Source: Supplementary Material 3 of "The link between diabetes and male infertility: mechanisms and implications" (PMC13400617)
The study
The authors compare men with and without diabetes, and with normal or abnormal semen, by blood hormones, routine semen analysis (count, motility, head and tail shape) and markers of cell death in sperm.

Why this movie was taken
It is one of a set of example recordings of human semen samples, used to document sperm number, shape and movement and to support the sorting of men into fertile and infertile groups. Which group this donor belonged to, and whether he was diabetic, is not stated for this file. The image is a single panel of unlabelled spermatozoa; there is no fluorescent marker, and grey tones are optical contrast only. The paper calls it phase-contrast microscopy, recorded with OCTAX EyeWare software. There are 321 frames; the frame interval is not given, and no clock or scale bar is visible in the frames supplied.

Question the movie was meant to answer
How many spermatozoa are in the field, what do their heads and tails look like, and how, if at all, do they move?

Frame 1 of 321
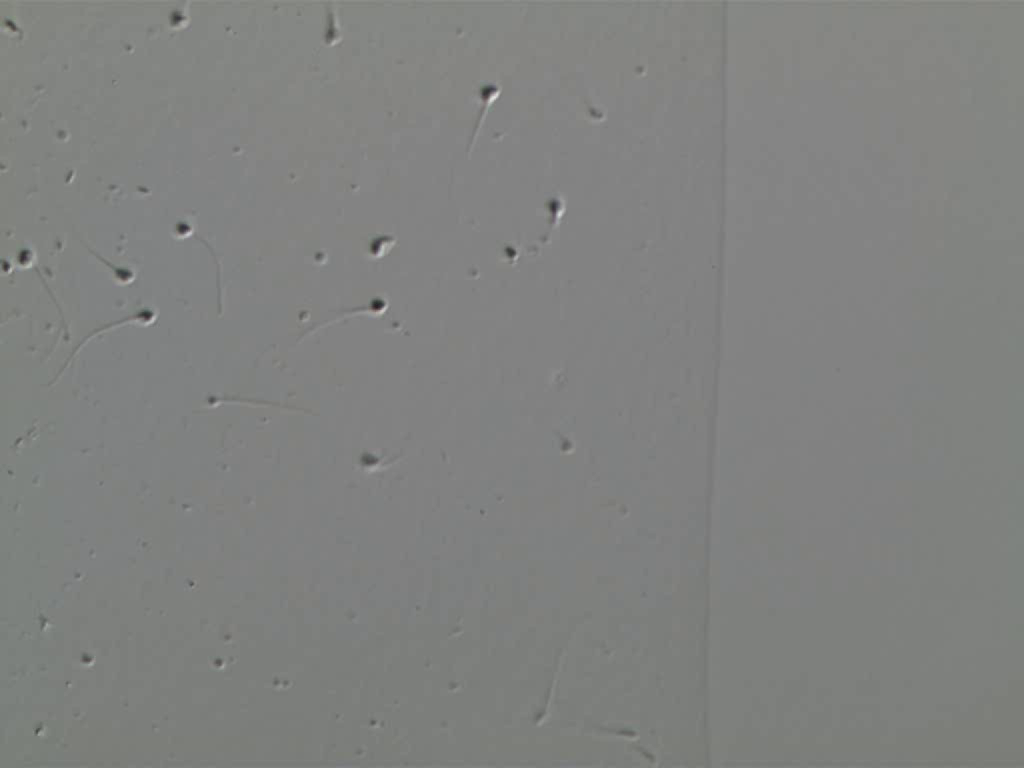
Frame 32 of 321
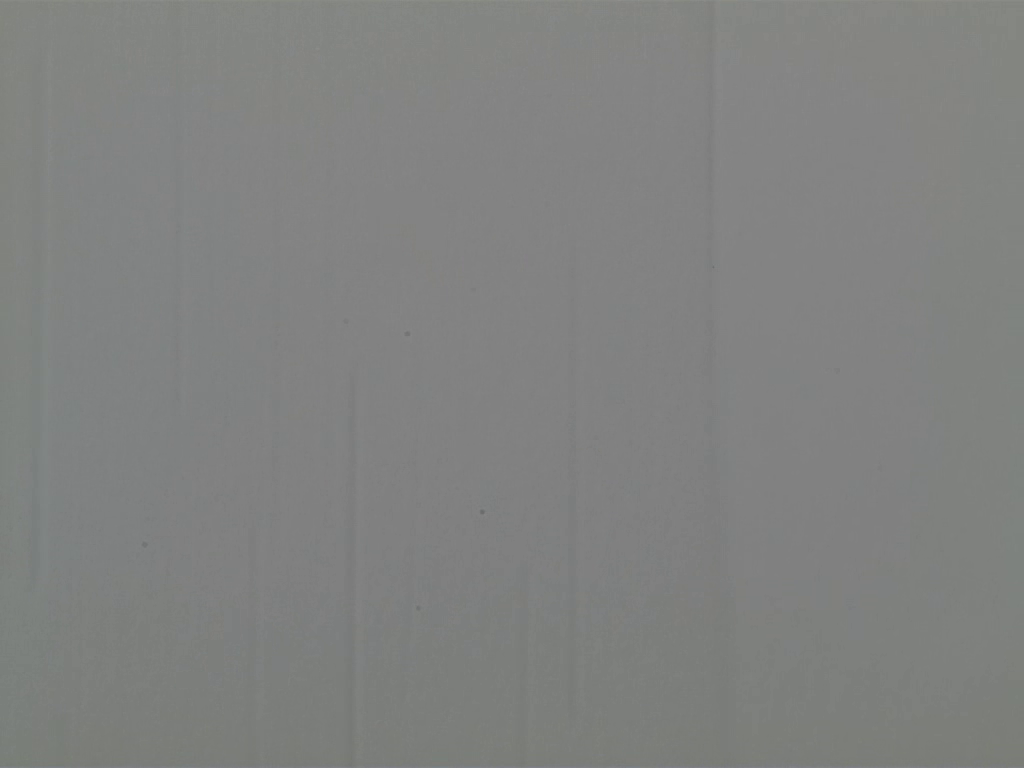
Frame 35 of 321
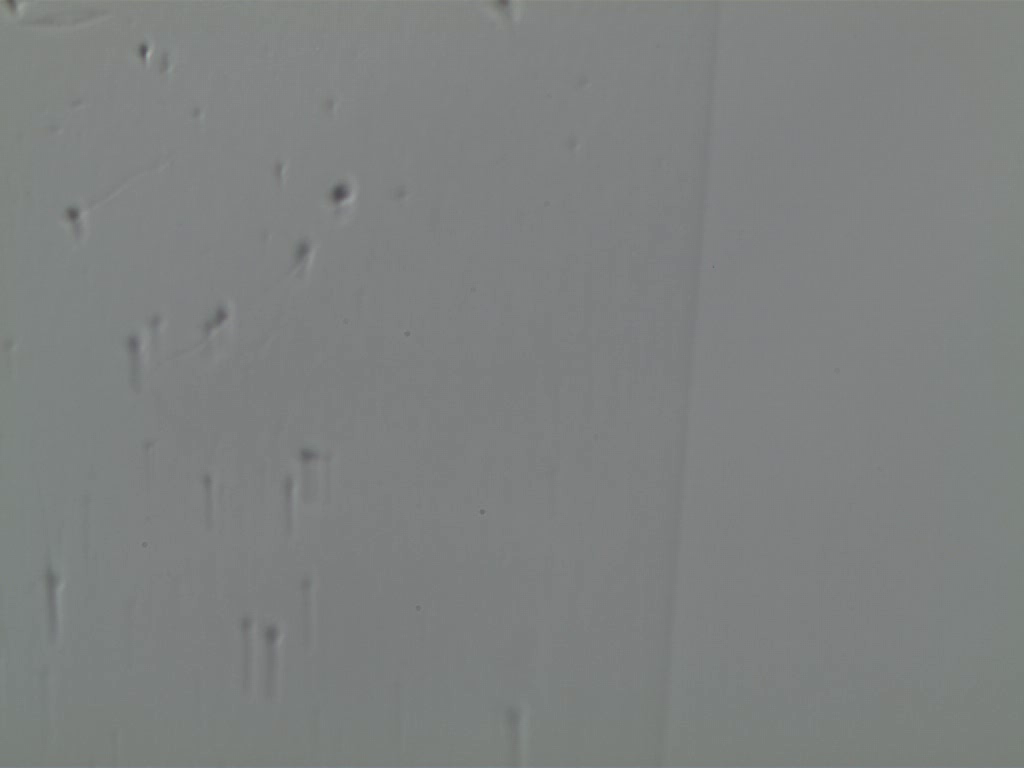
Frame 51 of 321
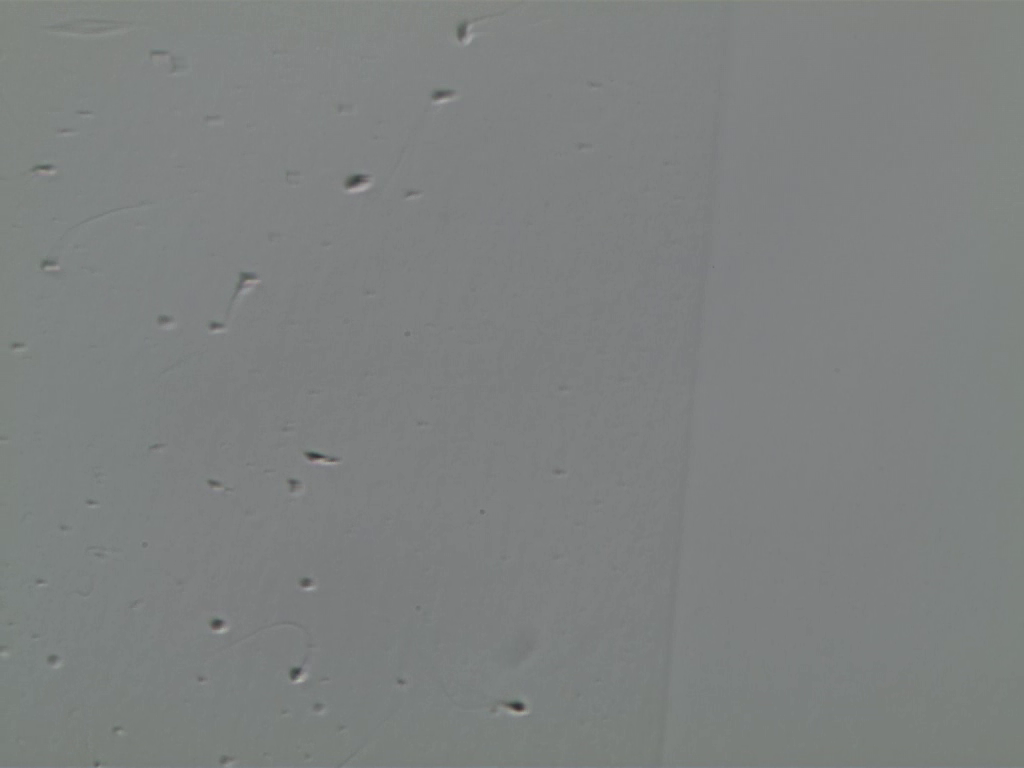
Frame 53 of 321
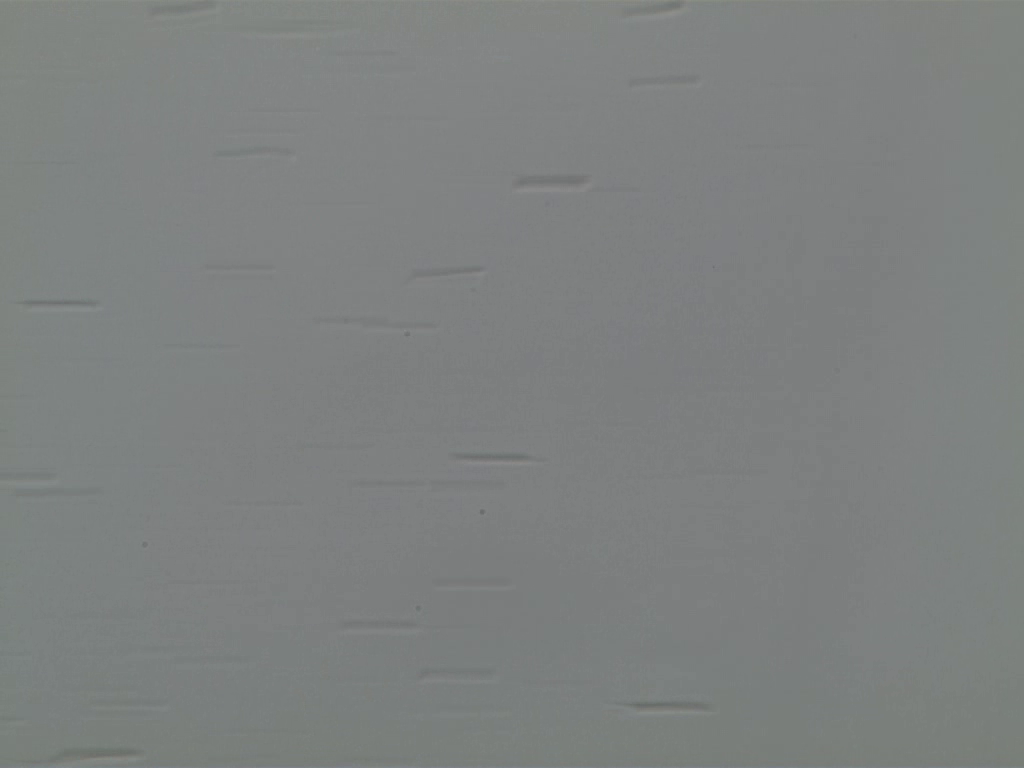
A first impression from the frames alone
Sperm heads stay out of a band about one flagellum wide inside the drop edge and do not pile up at it. Seen: no cell crosses the edge. At nearly every stop the outermost heads, swimming or not, also lie well short of it, usually by roughly a tail length and somewhat less at the crowded stop (120-147). A few fine dots lie much closer to the edge. Established: swimming sperm usually gather at solid walls and follow them. Inference: the missing pile-up suggests that the drop thins to a wedge too shallow for heads, that cells turn before contact, or that surface tension or drying excludes them. The notes record only that none cross. A strip this empty would bias counts made near an edge.

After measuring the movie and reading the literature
Sperm crowd a line inside the drop edge
In two recordings of human semen, no sperm head entered a strip just inside the drop's visible edge, but heads were usually crowded along the inner border of that strip; why they stop there was not tested.

The first reader saw an empty strip inside the drop edge, and no crowding there. The first holds; the second is mostly wrong. Why the strip is empty remains untested, because drop height was never measured.

I fitted the edge at ten stationary stops. At 10 of 10, no head entered the outer 93 px, in 226 frames, although interior density predicts 16.5 heads in the 0-97 px strip. A real head pasted there was found 199 of 200 times. Fine specks do lie in the strip and none just beyond the line, which supports it as the limit of the fluid.

Just inside the strip heads are crowded, peaking at 140-160 px. Rim over interior is 2.08 (1.36-2.86), and the excess appears at 7 of 10 stops, the three early sparse ones lacking it. It is firm for still heads but not for moving heads alone (1.60, 0.89-2.58). Some swimmers visibly run along the inner line in frames 284-320, but travel angles at the rim are no different from those far inside, so edge-following here rests on the eye.

Of five other movies, only MOESM2 shows an edge, and it repeats there: no head within 87 px in 55 frames, rim excess in 9 of 9 windows (1.19-3.15), control 112 of 112. Most rim tracks (17 of 20) move, at a median 10 degrees to the edge. The gap there is only about a third of a tail, so 'one flagellum wide' is not a rule.

The best reading, about 60% and inferred, is a drop that thins toward its rim, so heads advance to a limiting depth and gather there. Against a simple wedge, debris density does not extrapolate to zero at the edge. The main rival is stand-off or turning before contact: sperm are known to keep 10-20 um from walls, and still heads often lay nearer the edge than moving ones. Present inward flow is unlikely, as specks shifted under 1 px at every stop, though stuck specks would not show it.

The source paper says nothing of this in the passages searched, nor do Figs 1-3 or MOESM1. Depleted rims in drops and sperm gathering at boundaries are both published. What is left is a tidy combination in two recordings, with one practical point: counts near a drop edge can be biased, zero in the strip and often about double inside it.

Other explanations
1. Stand-off or turning before contact with the interface (about 25%). For: a 10-20 um equilibrium distance from planar walls is established (PMC4876399), close to the MOESM2 gap, and at 6 of 10 stops the outermost still head lay nearer the edge than the outermost moving head, equal at two, so swimmers do not clearly reach the limit. Against: the main-movie gap is larger (about 32-56 um), and still heads keep a limit too, though they may have swum there.
2. Evaporation, flow or surface tension moving cells inward (about 7%). For: reported for oil droplets (PMC7483418). Against: specks within 300 px of the edge shifted by a median of less than 1 px perpendicular to it at all 10 stops, over 5-44 frames. Specks stuck to the dish would not show flow, and earlier flow is not excluded.
3. The line is not the fluid boundary (about 5%). Against: specks run up to within about 12 px of it and none were counted in the 100 px beyond.
4. Detection failure (<1% for in-focus heads). Against: 199 of 200 and 112 of 112 pasted heads found.
5. Avoidance without accumulation, as first read: refuted pooled, but it describes 3 of 10 stops.

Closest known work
PMC7483418 (passages read), nearest for the empty band: drying emulsion drops form a ring depleted of oil droplets at the contact line by confinement in the meniscus, absent at high contact angle. Different: passive droplets pushed inward during drying.
PMC4876399 (passages read), nearest for the crowding: bull sperm gather at walls and corners, densest 10-20 um from walls. Different: solid channels, no excluded rim.
PMC7299960 (abstract opening only): human sperm form lines along rectangular-channel boundaries.
PMC3588556 (abstract opening only): PVP in sperm injection.
That embryologists pick motile sperm at droplet rims is recalled knowledge, not found in checks. Left as new: only the measured distance profile for sperm at a drop rim in two recordings.

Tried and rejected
Debris density as depth gauge: falls toward the edge but does not extrapolate to zero there. Travel angle here as proof of edge-following: far-interior tracks have the same median. Inward drift of specks: under 1 px at every stop. The 25 um bar of Fig. 2 as scale: gives implausibly long MOESM2 flagella, so flagellum length was used and micrometres are approximate (inference). One MOESM2 window (326-356) has only a weak excess, 1.19. Script failures: checks, rerun as 16 and 28.

